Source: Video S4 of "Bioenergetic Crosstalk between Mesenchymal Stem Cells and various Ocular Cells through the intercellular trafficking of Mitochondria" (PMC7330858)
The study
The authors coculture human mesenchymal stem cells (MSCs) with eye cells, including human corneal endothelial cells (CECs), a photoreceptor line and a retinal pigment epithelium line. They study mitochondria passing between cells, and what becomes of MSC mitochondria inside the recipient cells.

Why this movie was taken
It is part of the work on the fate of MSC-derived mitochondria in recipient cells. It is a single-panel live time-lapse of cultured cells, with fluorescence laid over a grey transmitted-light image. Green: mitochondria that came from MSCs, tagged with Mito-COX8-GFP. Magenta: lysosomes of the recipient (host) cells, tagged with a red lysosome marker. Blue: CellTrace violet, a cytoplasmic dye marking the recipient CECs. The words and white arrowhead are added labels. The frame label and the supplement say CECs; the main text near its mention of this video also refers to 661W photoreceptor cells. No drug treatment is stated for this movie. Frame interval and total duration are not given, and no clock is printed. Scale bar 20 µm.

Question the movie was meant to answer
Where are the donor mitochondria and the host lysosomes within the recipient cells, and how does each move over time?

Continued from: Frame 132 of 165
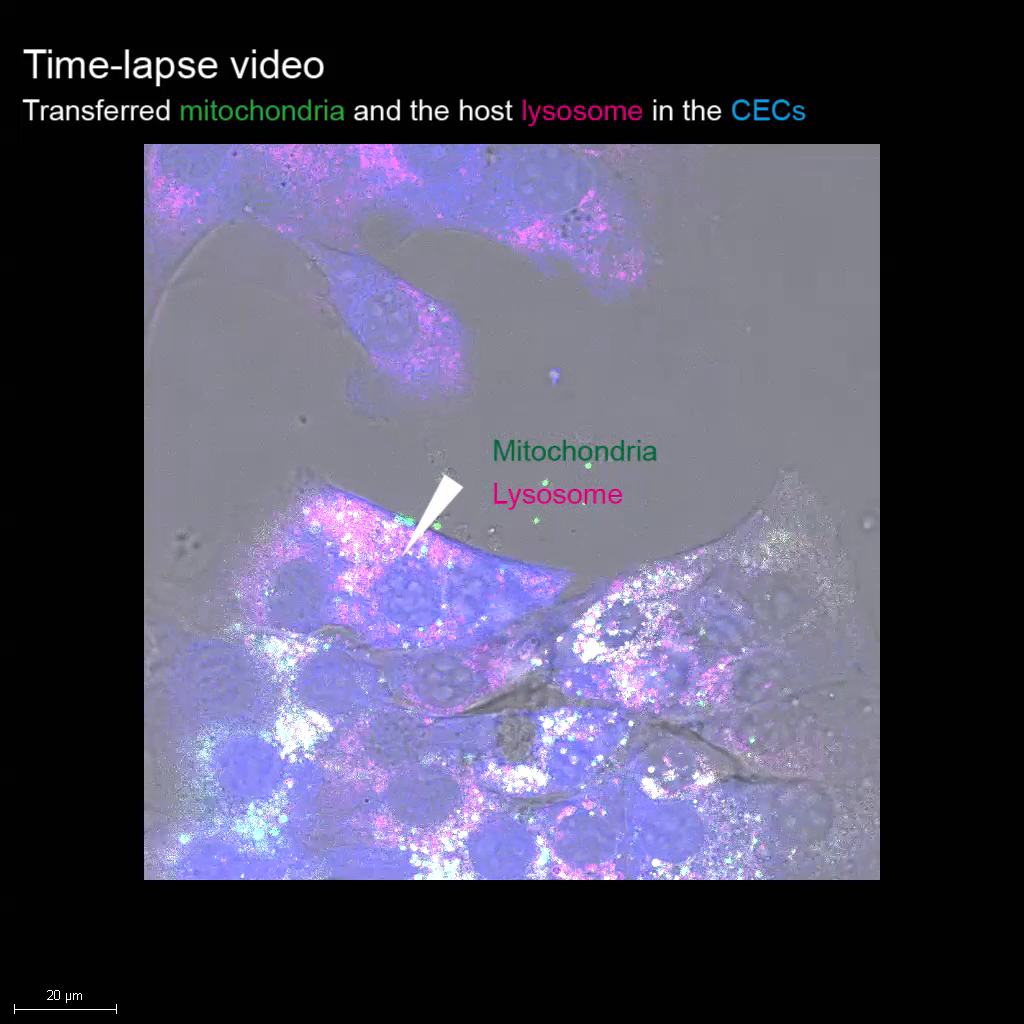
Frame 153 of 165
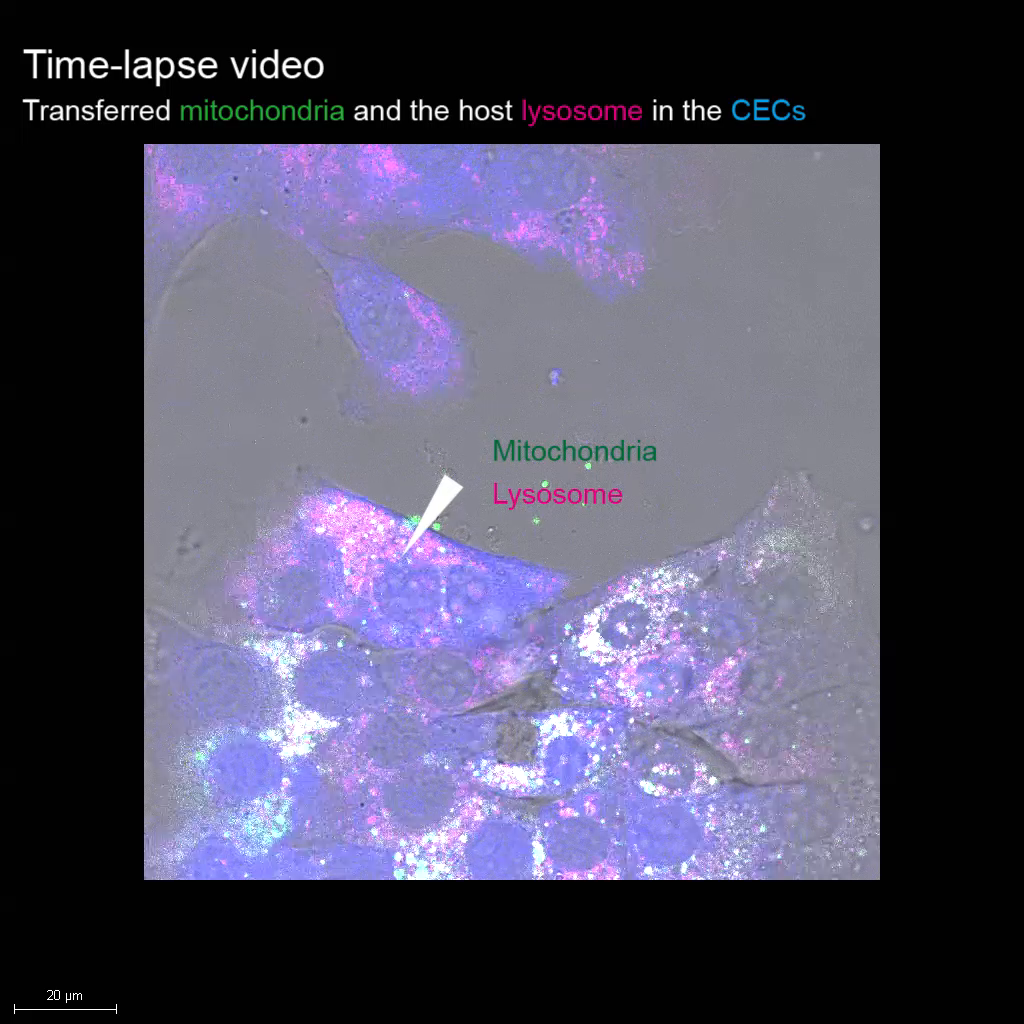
The marked recipient cell begins to lose GFP signal from its lysosome-rich pool while the lysosome signal there holds. The other cells of the group do not dim, so bleaching is an unlikely cause. In other systems GFP is quenched when mitochondria reach acidic lysosomes (PMC6961211), so early degradation is possible, but donor mitochondria could equally have moved out of the focal plane. The line in the cleft brightens and then weakens toward the end of the interval.

The other cells keep their mixed cargo close to the nuclei, with packing that changes cell by cell. In the small cell beside the debris, puncta that overlay the nucleus clear away, leaving cargo heaped along its debris-facing flank. The heavily loaded neighbour's band opens around a more sharply outlined nucleus, over which a small bright clump now sits, and sharper nuclei in several cells suggest that focus also shifted. The lysosome-dominated patch below parts around what looks like its own nucleus, so it probably belongs to an adjoining cell, as I suspected. The ringed cell's clump breaks up again.

Across the gap, the elongated cell's donor-positive particle travels about 5 µm back toward the rear along the cell edge, while the lysosome patch stays in place. The thin lamella remains outlined.

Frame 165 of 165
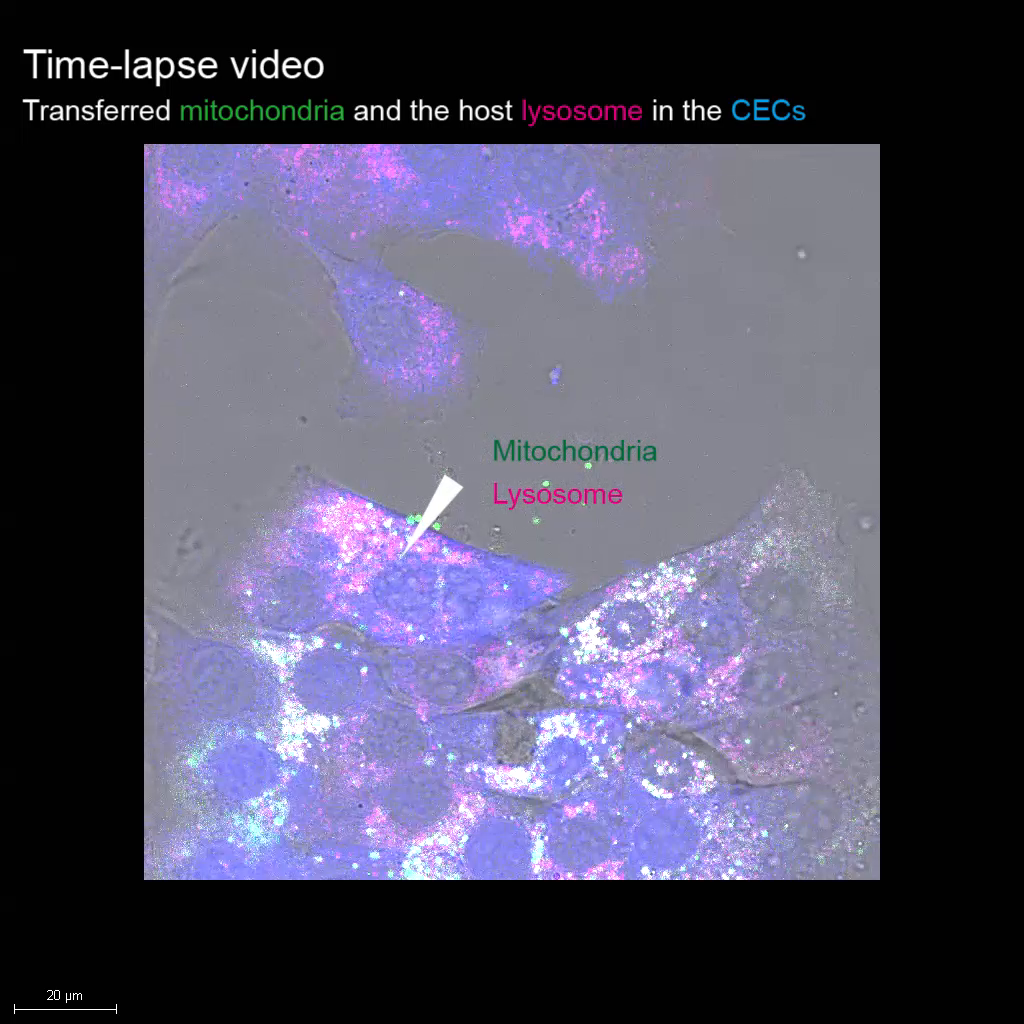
The recipient cells end as they began, with most donor mitochondria and lysosomes held near the nuclei while the local packing keeps turning over. In the ringed cell, scattered puncta regroup into a nearly continuous arc along the lower nuclear rim, so its clump re-forms after breaking up. The heavily loaded neighbour's band looks slightly looser, although one flank stays dense and its total signal hardly changes. A fluctuating balance of dynein and kinesin probably drives such rearrangement, though cells at different heights can also enter and leave focus separately.

In the marked cell, the line in the cleft stays faint, and the lysosome pool extends along the free edge above the nuclei. GFP in this cell remains lower than at the start, by roughly a quarter, while its lysosome signal has fallen by only about a tenth and the rest of the group is nearly unchanged. The elongated cell's lysosome patch disperses within its broad end, and its donor-positive particle stays on the rearward side of it, again bright in both signals.

Across the movie, both signals share pools and often regroup together. This supports lasting association. The one local fall in GFP could reflect quenching, degradation or movement out of focus, so enclosure, fusion with host mitochondria and degradation all remain unproven.

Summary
The recipient corneal endothelial cells already hold MSC-derived mitochondria at frame 1, so the movie shows what happens after transfer. Loads are unequal: crowded cells carry dense GFP heaps, while cells across the gap carry lysosomes but almost no GFP. Throughout, the cells keep most of both organelles near their nuclei. In general, dynein pulls lysosomes inward and kinesin moves them outward (PMC9452499), and a fluctuating balance probably explains the reshuffling here.

The small cell beside the debris gathers cargo on one flank by frame 38, then builds a second clump, which grows about threefold between frames 71 and 132. The heavily loaded cell loosens its crescent by frame 71 and repacks it by 90, partly through a focus change. The marked cell keeps its lysosome-rich pool on the free-edge side and also collects a lysosome patch at its far corner, largest near frame 120. Its GFP ends about a quarter lower while the rest of the group stays level. Across the gap, the elongated cell's tail shortens by about 13 µm while its front keeps a thin lamella that hardly advances, and its neighbours close a small opening steadily by about frame 153. Elapsed time is unknown.

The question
The movie answers this partly. Location is fairly clear: both organelles sit mainly around nuclei, often in shared pools (frames 1, 38, 90, 132 and 165). Mixing is not uniform, because the marked cell's pool is lysosome-dominated while one cell deep in the group keeps a GFP-dominated heap with much less lysosome signal. Within the crowded pools, movement is answered only in broad terms: local regrouping, with mixed clusters relocating together, plus some lysosomes reaching the marked cell's far corner with little GFP. One isolated particle is more informative. In the elongated cell, a GFP spot that also carries lysosome signal pauses, runs about 10 µm between frames 11 and 16, and later moves about 5 µm back (frames 132 to 153) while the lysosome patch stays in place. Speeds per minute cannot be given without the frame interval. Overlap cannot show enclosure. GFP is normally quenched in acidic lysosomes (PMC6961211), so long-lasting bright overlap may mean contact with lysosomes or incomplete acid exposure.

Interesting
First, the marked cell loses GFP signal from its pool in two steps, with a partial recovery between them, while its lysosome signal falls much less. This could be quenching and degradation of donor mitochondria, or their movement out of focus. Confidence is moderate for the fall and low for the cause. Z-stacks with a pH-sensitive and a pH-stable mitochondrial tag, with and without bafilomycin, would distinguish these.

Second, the single double-labelled particle appears to be carried as one unit. It could be a donor mitochondrion inside a lysosome, or one tethered to it. Confidence is good for the directed run and low for the arrangement. Faster imaging, nocodazole and correlative electron microscopy would test it.

Third, the marked cell appears to have two nuclei, with puncta lodged in the cleft for much of the movie. The nuclei could trap organelles, or a microtubule-organising centre could lie there. Confidence is moderate for two nuclei and low for the cause. Nuclear, membrane and centrosome labelling would test it. GFP particles outside the free edge meanwhile stay put to frame 165 without visible uptake, so contact with donors may matter more than released material, although these few may simply be debris.

